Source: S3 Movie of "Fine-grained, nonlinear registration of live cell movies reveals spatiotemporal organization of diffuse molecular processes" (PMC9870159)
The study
The authors develop image registration software that maps every frame of a live-cell movie onto one reference shape, so that signals can be followed over time at any place inside a cell that changes shape. They compare it with their older method, which tracks the cell edge and divides the cell into a grid of small sampling windows.

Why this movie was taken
It shows the older windowing method on one human U2OS osteosarcoma cell expressing mNeonGreen-actin, Halo-CAAX (membrane) and SNAP-tagged endogenous profilin, treated with 25 µM blebbistatin (myosin II inhibitor). The images are computed overlays, not raw fluorescence. Red: sampling windows covering the cell. Pink: area detected as transverse actin arcs, by intensity threshold and hole filling. Black lines: window boundaries; the black numbers appear to be window indices. Windows are nominally 0.6 µm wide and deep, in layers counted inward from the edge. Left: whole cell, scale bar 10 µm. Right: zoomed view, scale bar 5 µm. Acquired every 5 s, replayed at 7 frames/s; no clock is printed.

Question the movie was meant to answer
How do the cell outline, the window grid and the detected arc area behave relative to one another over time?

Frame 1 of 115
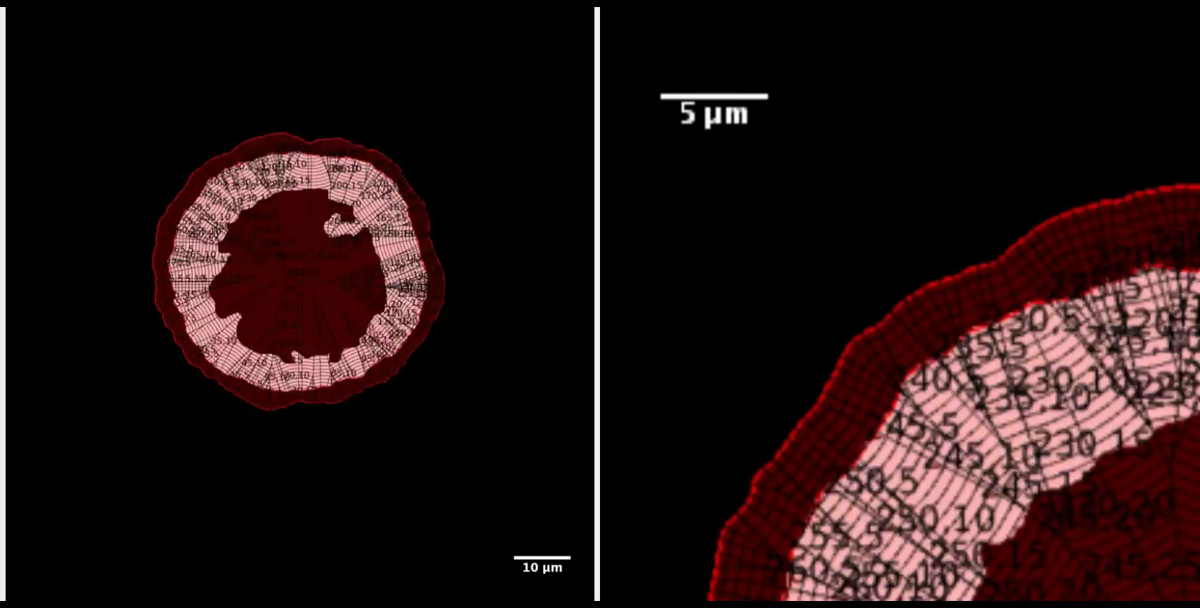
This U2OS cell is spread into a nearly round disc about 50 µm across, with no obvious front or rear. In spread cells like this, actin polymerises against the membrane in a thin lamellipodium, supplied partly by profilin-bound monomers, and the network flows inward. Behind it, in the lamella, myosin II bundles and contracts filaments into transverse arcs running parallel to the edge, which move toward the cell centre. Blebbistatin holds myosin II in a weakly actin-binding state (PMC3396643), and U2OS lamellae under it can keep an actin network without evident stress fibres (PMC3718327). The overlay does not say when the drug was added, so this frame is not necessarily an untreated baseline.

The detected arcs form an almost continuous belt around the cell, set back roughly 3–4 µm from a gently scalloped edge. Raw actin of this same cell, in a companion movie, shows a broad, finely streaked ring rather than well-separated bundles, so the belt is best read as the actin-dense lamella. The arc-free rim holds the lamellipodium, which there is only a thin bright lip of about 1 µm, plus a dimmer zone grading into the ring. The belt begins about five or six window layers in and reaches roughly layer 15; both borders are intensity cut-offs. Because windows are counted from the edge, the test is whether a given layer stays on the arcs if edge and arcs move independently.

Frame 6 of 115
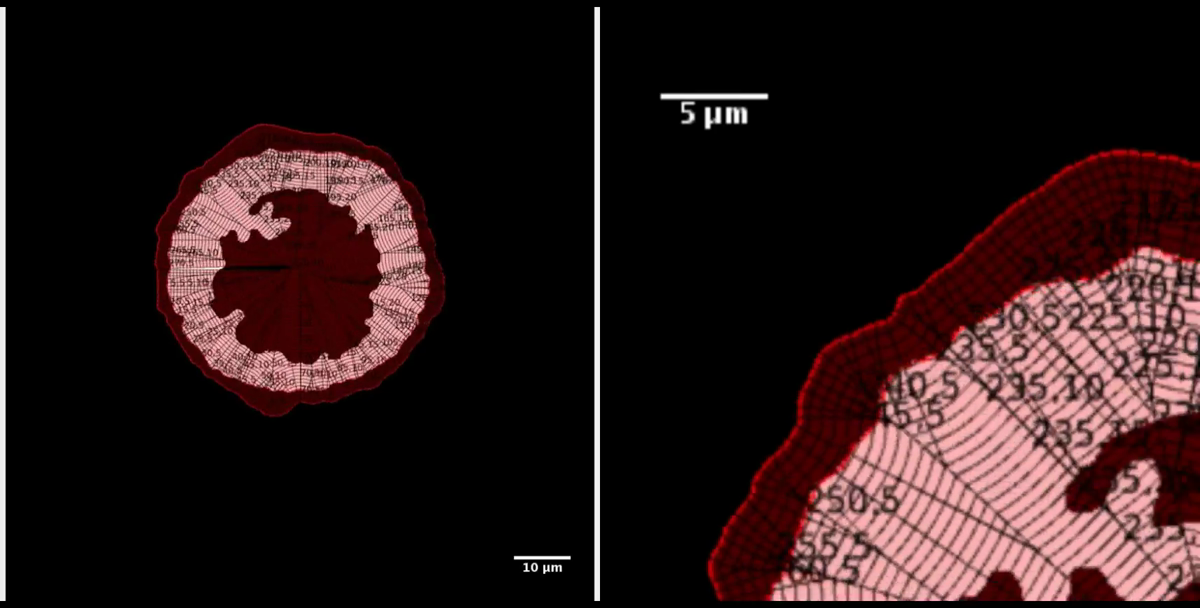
The upper left of the cell is protruding, probably because actin there is polymerising faster than the network flows rearward. Over 25 s this sector bulges outward by nearly 2 µm, while the neighbouring flank barely moves and a notch deepens between them. A smaller bulge of about 1 µm forms on the opposite, lower margin.

The arc area's outer border also shifts outward beneath the upper bulge, but only by roughly 1 µm. The arc-free rim therefore widens there by one or two window layers, so a given layer no longer meets the arcs at the same point all around the cell. Since arcs normally flow inward, this outward shift probably reflects new bundling at the lamellipodium base or a change in detection, not arcs travelling outward.

The belt's inner border gains a several-micrometre extension within one or two frames, partly enclosing an undetected gap. Arc flow, typically about a micrometre per minute or less, is too slow for that, so thresholding probably joined existing inner actin to the belt.

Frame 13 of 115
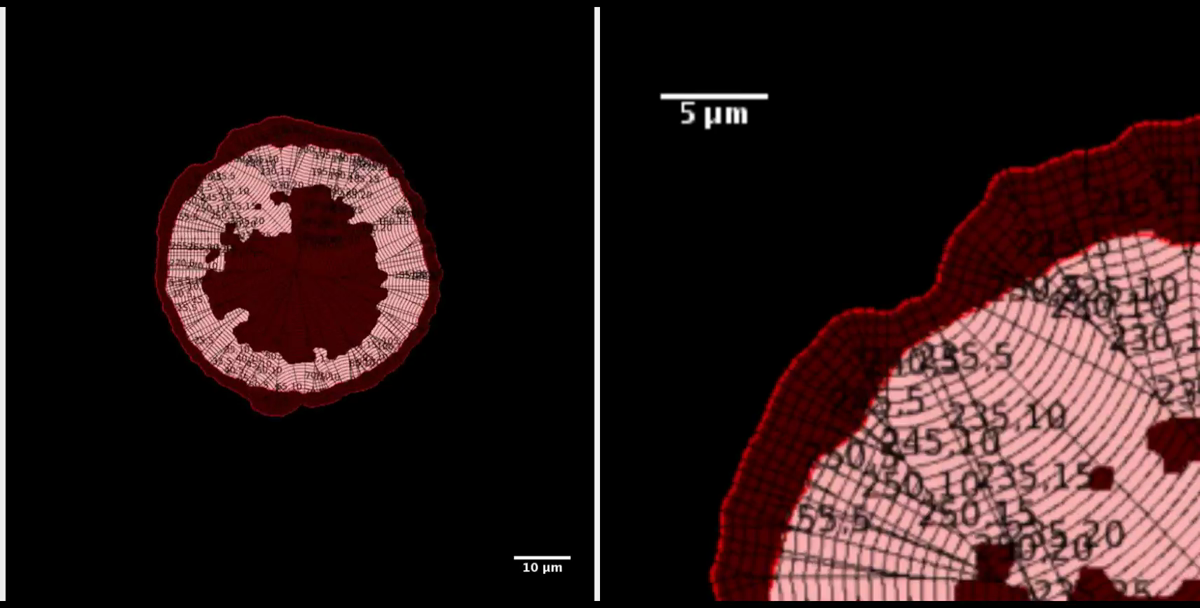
The upper-left edge keeps protruding in separate sectors, suggesting that local actin assembly, not a uniform expansion, sets edge speed. Over 35 s the bulge's shoulder advances about 1.5 µm and broadens toward the notch, mostly in the second half, while the notch itself stalls. The flank beyond it bulges by a similar amount, 1–1.7 µm, so both sides of the notch are now growing.

The arc area's outer border does not copy this outline. It smooths as it shifts outward about 1 µm, even behind the stalled notch, where the arc-free rim shrinks to about 2 µm; beneath the bulge the rim is about 5 µm. New bundles may be condensing at the lamellipodium base, though detection could contribute. Layer 5 therefore samples arcs behind the notch but arc-free rim under the bulge, and windows deep behind the notch fan out well beyond 0.6 µm.

The inner gap repeatedly closes and reopens within 5–10 s, strengthening the thresholding explanation.

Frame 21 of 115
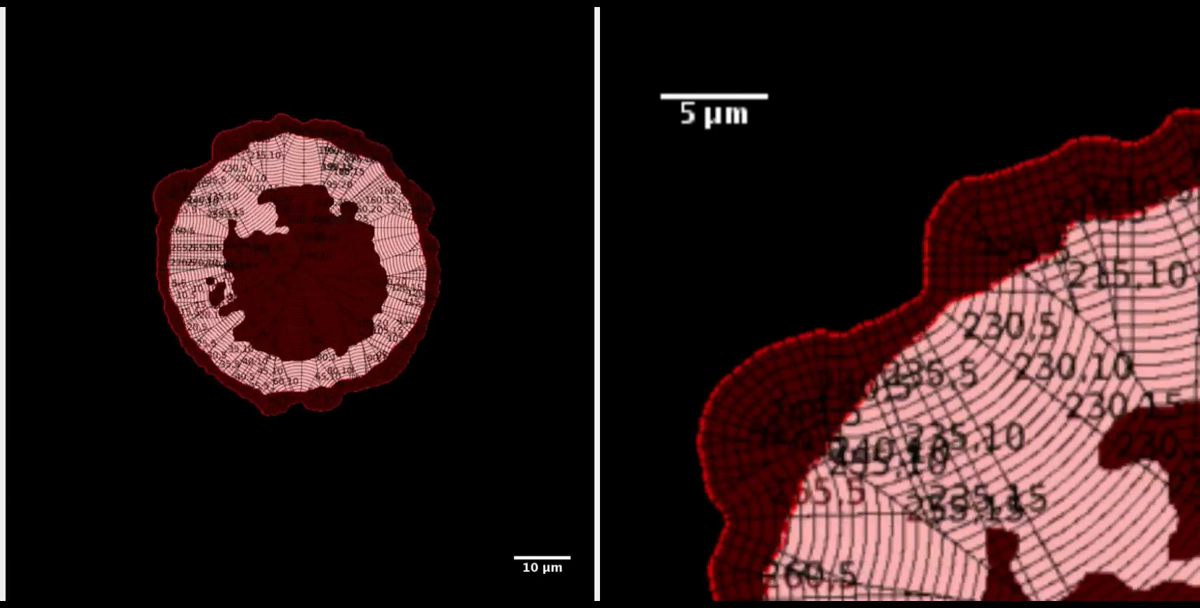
Protrusion shifts along the edge rather than pushing the whole front forward. On the flank beyond the notch, the shoulder farther from the notch advances about 2–3 µm, mostly in the last 25 s, while the shoulder beside it flattens and slips back by nearly 1 µm. Local actin assembly has probably moved sideways, leaving rearward flow or membrane tension to win where it declined. The upper bulge also widens toward the notch by 1–2 µm, yet the notch barely moves.

The arcs again respond differently. Their outer border hardly shifts beneath the growing flank, so the arc-free rim there widens to 5–6 µm. Behind the notch and the upper bulge's crown, detected arcs extend outward, by about 1 µm at the crown, leaving a rim of about 1.5 µm at the notch. That fits new bundling at the lamellipodium base, or detection.

Layer 5 therefore samples different actin networks in neighbouring sectors. Columns slip too: the region behind the notch changes from about index 235 to 230, so one index does not follow one cellular location.

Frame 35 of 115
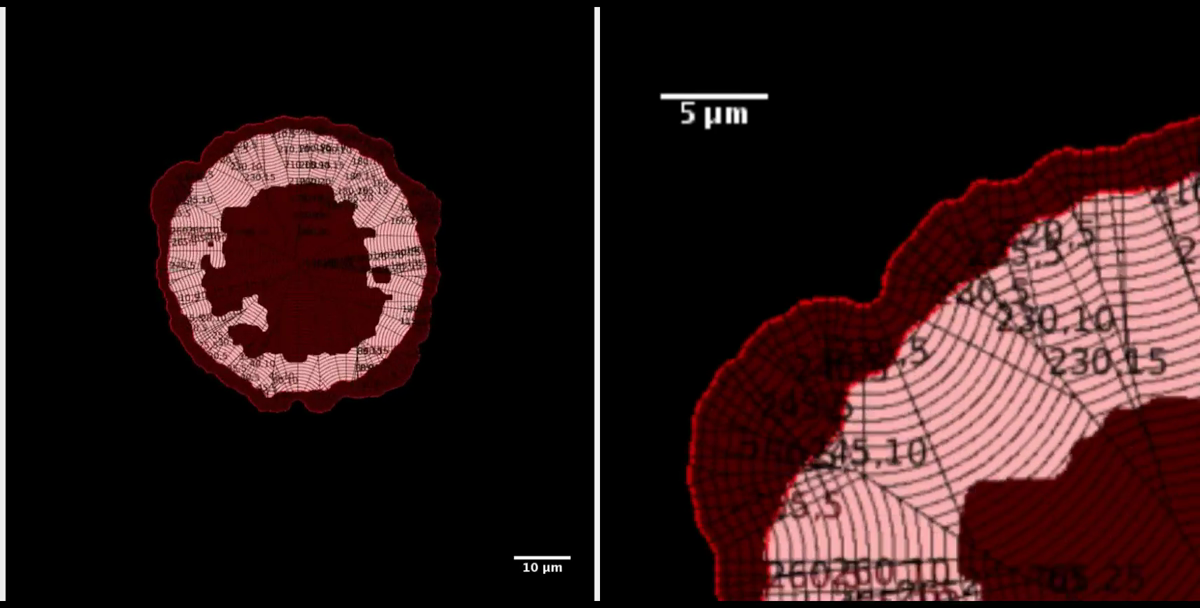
Protrusion returns to the shoulder it had deserted, so edge activity here alternates between neighbouring sectors. On the flank, the side nearest the notch advances about 1.5–2 µm in 70 s, reversing its earlier slip. The outermost flank gains only about 0.5 µm, but the edge farther round gains a little over 1 µm, so protrusion spreads to both sides of the earlier bulge. The notch shifts nearly 2 µm toward the flank as the upper bulge fills its near side. That bulge's former shoulder slips back 0.5–1 µm, probably because rearward flow or membrane tension now exceeds local assembly.

Beneath it, detected arcs extend outward about 1 µm as the edge recedes, narrowing the arc-free rim to roughly 3 µm; the flank's stays 5–6 µm. Edge and arcs can thus move oppositely. Behind the notch, sparse columns fan out over several micrometres, averaging different arc regions.

The perforated inner arc extension stays detected for most of the interval, then over 40 µm² of it vanishes in the last 5 s step. Raw actin of this cell, in the companion movie, does not dim there, so inner actin sitting just above the detection level has fallen out of the mask; dispersal under blebbistatin is not the cause.

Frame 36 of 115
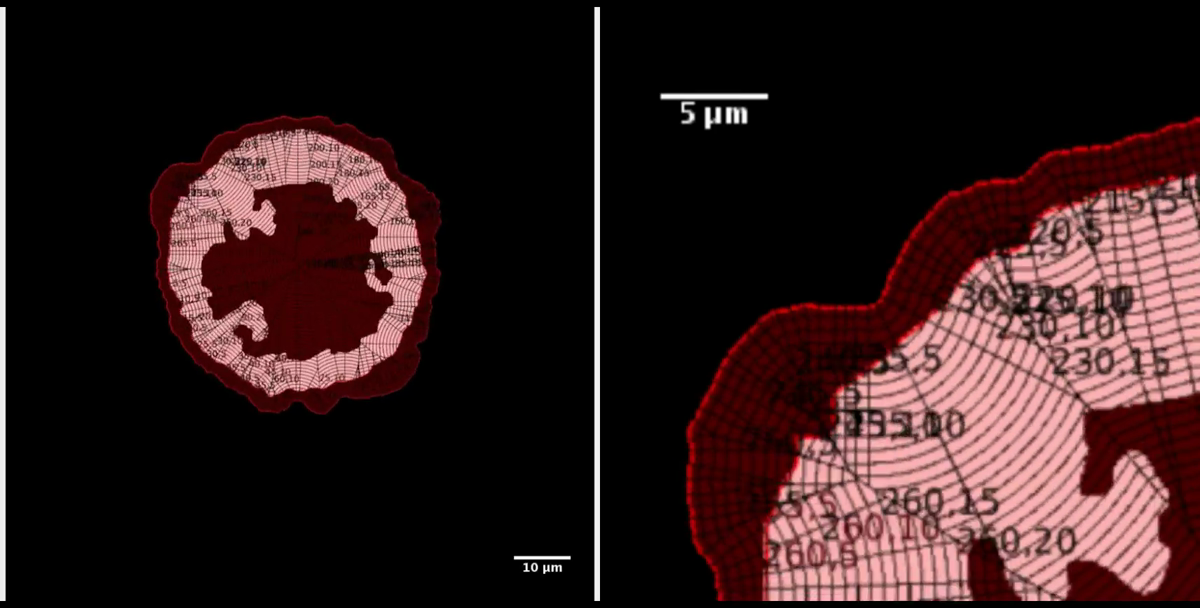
The cell's actin architecture probably changes little in these 5 s, although the area classified as arcs changes greatly. Inside the upper-left bulge, the detected area suddenly projects roughly 8–9 µm farther toward the cell centre, around small undetected gaps. Arcs flowing at about a micrometre per minute would move only about 0.1 µm in this time, so dim inner actin has probably rejoined the belt above the detection level, with hole filling perhaps adding area. Raw actin of the same cell, in the companion movie, brightens there by only a percent or so, which is noise rather than assembly.

The edge is much steadier. The margin beside the notch lies only about 0.4 µm farther back, too small a difference to call retraction from one frame. The windows nevertheless rearrange: deep in the bulge, label 260,10 shifts by about 2 µm. Cell edge, arc mask and grid thus change at very different rates, so a jump in arc-window signal need not mean that actin moved.

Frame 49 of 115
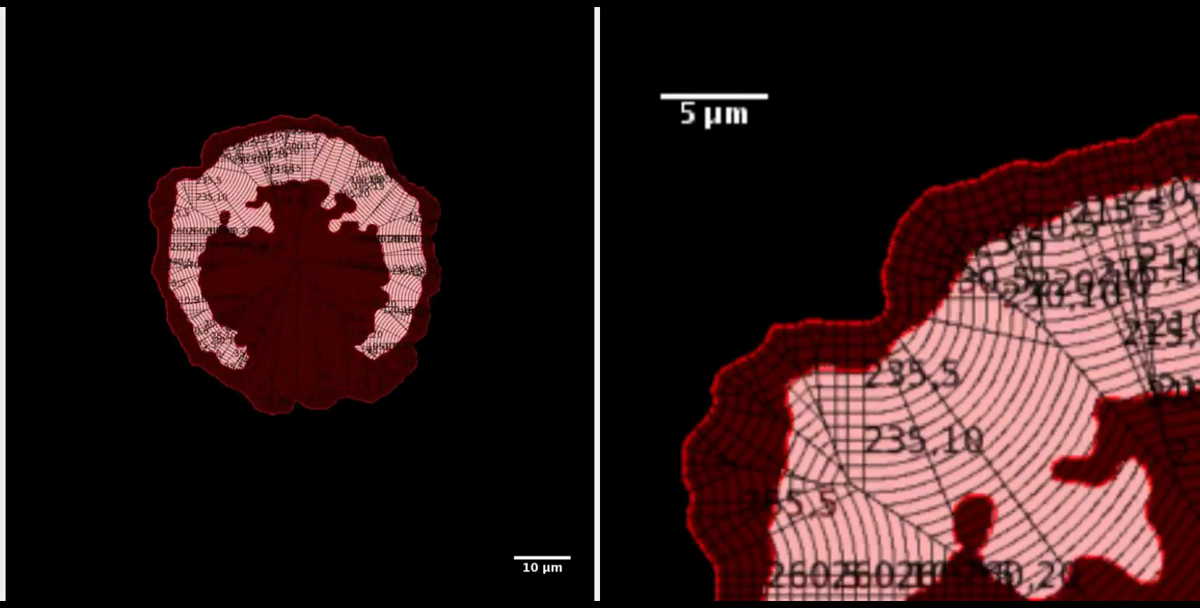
The actin ring along the lower margin is probably thinning slowly, but the sudden loss of that stretch from the detected area is a classification change. Roughly 20 µm of the belt, continuous until the last 5 s step, is now missing, while the edge outside it barely moves. Flowing arcs could not clear that distance so quickly. Raw actin of this cell, in the companion movie, does not jump, yet over this minute the lower ring's brightness above the neighbouring cytoplasm falls by about a fifth, bringing it closer to the detection level. Myosin inhibition could cause such a fade; nothing here tests it.

Protrusion again alternates between neighbours. The side of the notch that had slipped back advances nearly 1 µm, mostly in the second half, while the other bulge's shoulder flattens by nearly 1 µm, mostly in the first. Beneath that shoulder, detected arcs extend outward about 2 µm, halving the arc-free rim to about 2.5 µm. In other cells, stalled lamellipodial actin condenses into arcs, normally with myosin II's help; residual activity or crosslinkers might do this here. Deep columns behind the advancing side also slip, from about index 230 to 215.

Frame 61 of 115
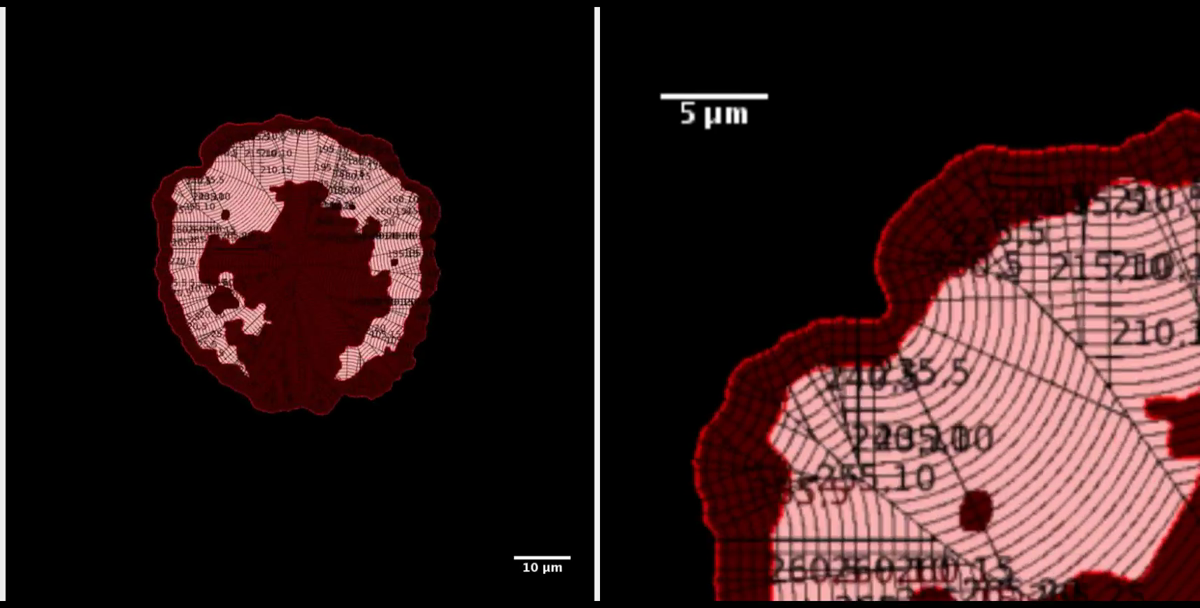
The actin ring along the lower margin keeps fading until it sits at the detection level. The missing stretch was detected again 5 s after the last note and held for most of the minute. A break a few micrometres long or less then persisted for the last 20–25 s before the stretch vanished again in the final 5 s step. Raw actin of this cell, in the companion movie, declines smoothly through this: the lower ring's brightness above the neighbouring cytoplasm falls by about two thirds. The on-off losses are therefore thresholding, but real thinning underlies them. It could reflect myosin inhibition, though no untreated cell is shown.

The upper-left edge keeps trading protrusion between neighbours, probably through local shifts in actin assembly. The bulge's crown advances about 1–1.5 µm unevenly, the outer flank slips back about 0.5 µm, and the notch stays put. Arcs do not follow the crown, so its arc-free rim widens to about 4 µm, while the flank's narrows by about 1 µm.

Inside the bulge, undetected gaps enlarge, split and mostly close within seconds, too fast for arc flow. Index 235 stays behind the stationary notch, while neighbouring columns keep rearranging.

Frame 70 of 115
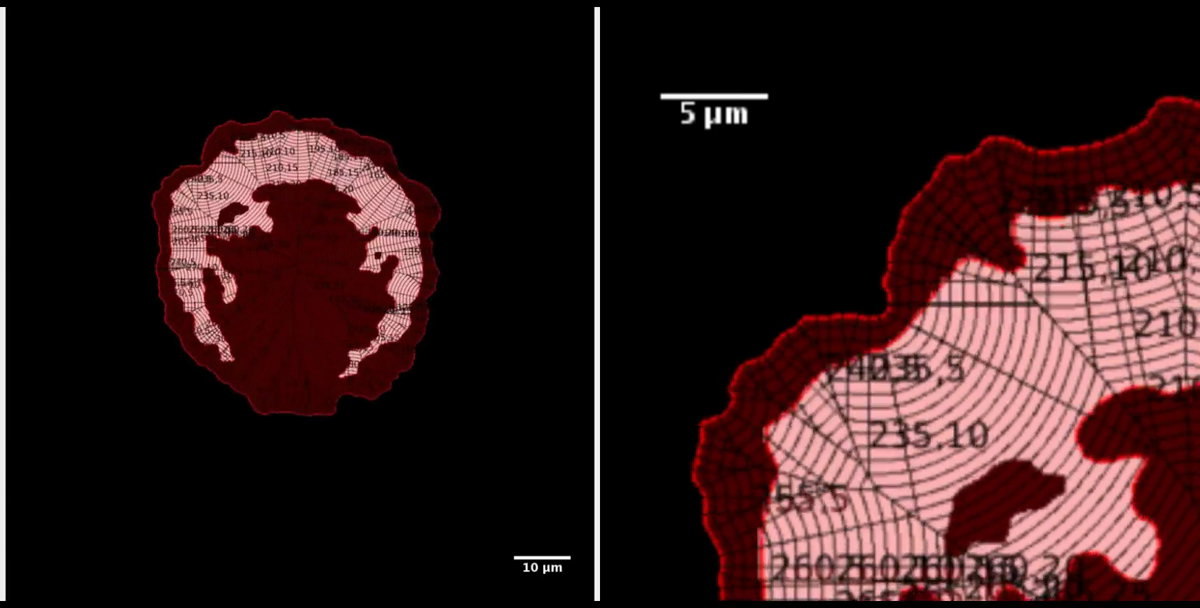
Actin in the belt weakens in places where the edge barely moves. Beneath the upper bulge's crown, an arc-free pocket cuts 2–3 µm into the belt in the last 10 s, too fast for arc flow; raw actin of this cell, in the companion movie, dips there by about 10%, enough to cross the detection level. The edge there only sharpens into a small point, while its notch-facing side slips back about 0.5 µm and the next sector along advances nearly 1 µm. The arc-free rim is therefore about 6 µm deep at the pocket but under 2 µm at the notch: layer 5 misses arcs in one place and samples them in the other. Index 235 still sits behind the notch.

The inner border beside the bulge shows a steadier loss, an indentation that persists and widens over about 30 s, whereas the nearby enclosed gap merely shrinks and regrows.

Along the lower margin, arcs reappear only briefly as a thin, ragged strip. The raw ring there is now only slightly brighter than the cytoplasm inside it, while the upper ring stays bright. Thinning is therefore real and regional; uniform photobleaching would not spare one side, and myosin inhibition remains a possible cause.

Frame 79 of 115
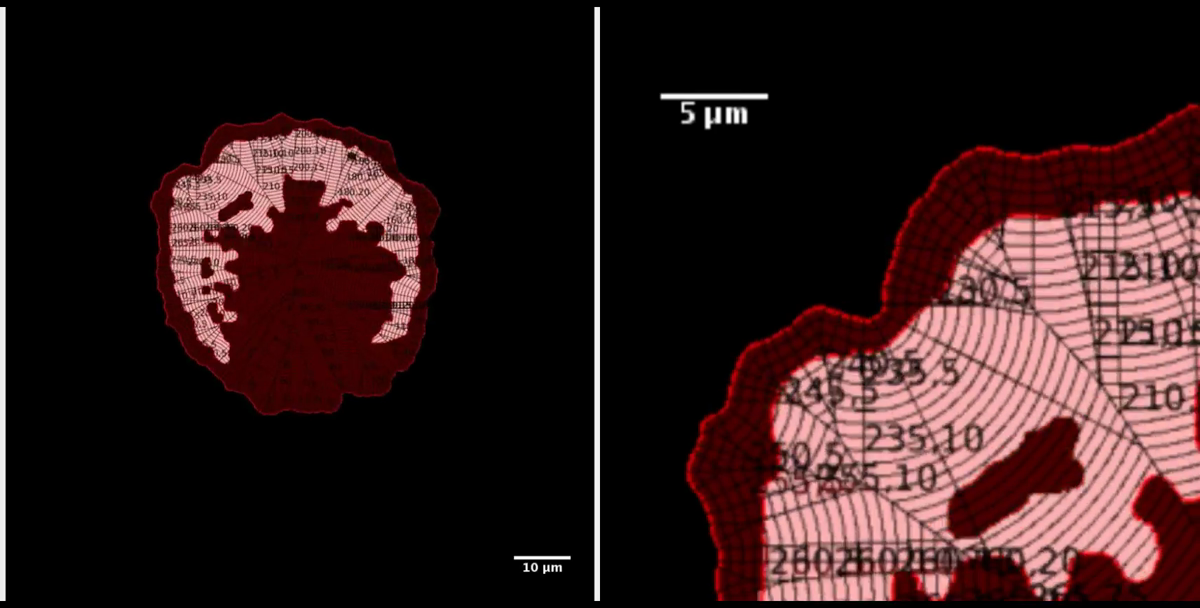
The actin arcs probably reorganise little over these 45 s, although the mask changes a lot. The pocket beneath the upper bulge's crown mostly refills within 5 s as raw actin there, in the companion movie, returns toward its earlier level, so that weakening was slight and brief. The inner indentation I called a steadier loss is also detected as arcs by the end. About 30 s in, the inner arc extension drops out for one frame, opening the enclosed gap to the cell centre, and largely returns 5 s later, with no matching change in raw actin. This fits dim actin near threshold, with its connection to the belt and hole filling deciding what is drawn.

Along the lower margin, a thin strip briefly completes the ring, then vanishes within 5 s. The raw ring there is faint but still slightly above its surroundings, so actin is sparse rather than absent; whether blebbistatin thinned it remains open.

The edge changes modestly: the crown's point flattens and the sector beyond slips back nearly 1 µm, while the flank's notch-side shoulder gains about 0.5 µm. Arcs extend outward beneath that flank, narrowing its rim to about 2 µm. Index 235 stays behind the notch, so its deeper windows switch class without the grid shifting.

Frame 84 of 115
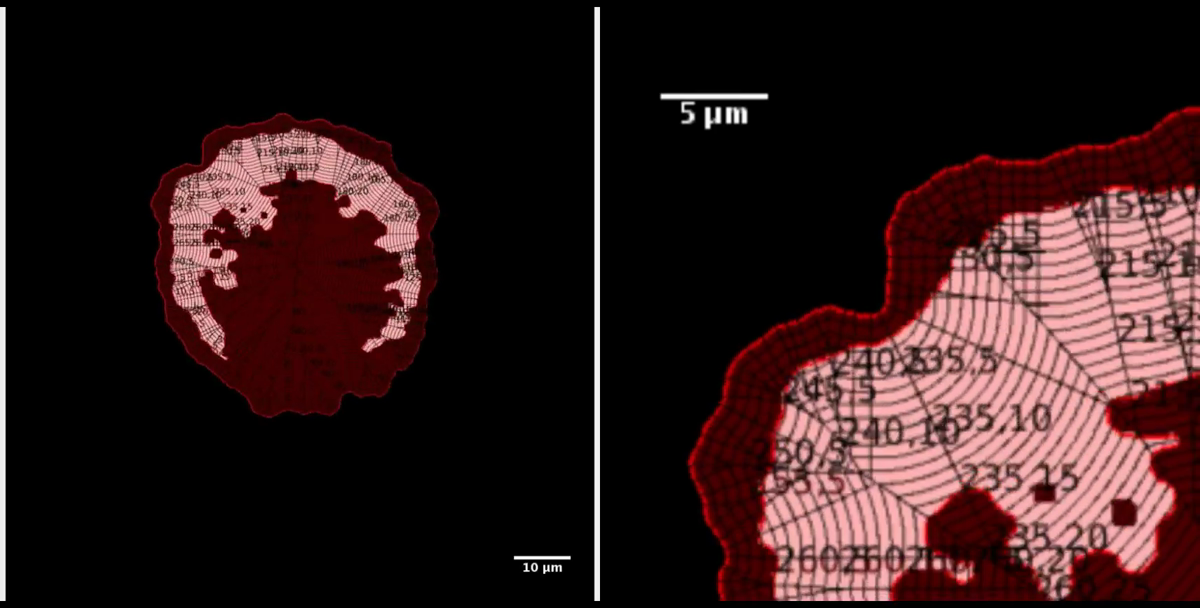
Actin assembly probably shifts again within the upper bulge: its notch-facing side advances about 1 µm over 25 s, while its crown slips back roughly 0.5 µm and the notch stays put. The arcs' outer border hardly follows, so the arc-free rim widens slightly on the advancing side.

Deeper in, the enclosed gap opens toward the cell centre within 5 s, then its upper part fills with detected arcs within another 5–10 s. Specks about 1 µm across come and go there; their square shape points to mask processing rather than actin structure. A cleft in the inner border, however, lasts at least 10 s, so local thinning of the bundles is possible.

The lower margin lacks detected arcs throughout, consistent with sparse bundles there.

My view of index 235 as fixed now needs correcting: at the last step its layer 10 label jumps nearly 3 µm toward the bulge, and 240 appears near its old place, although the edge barely moves.

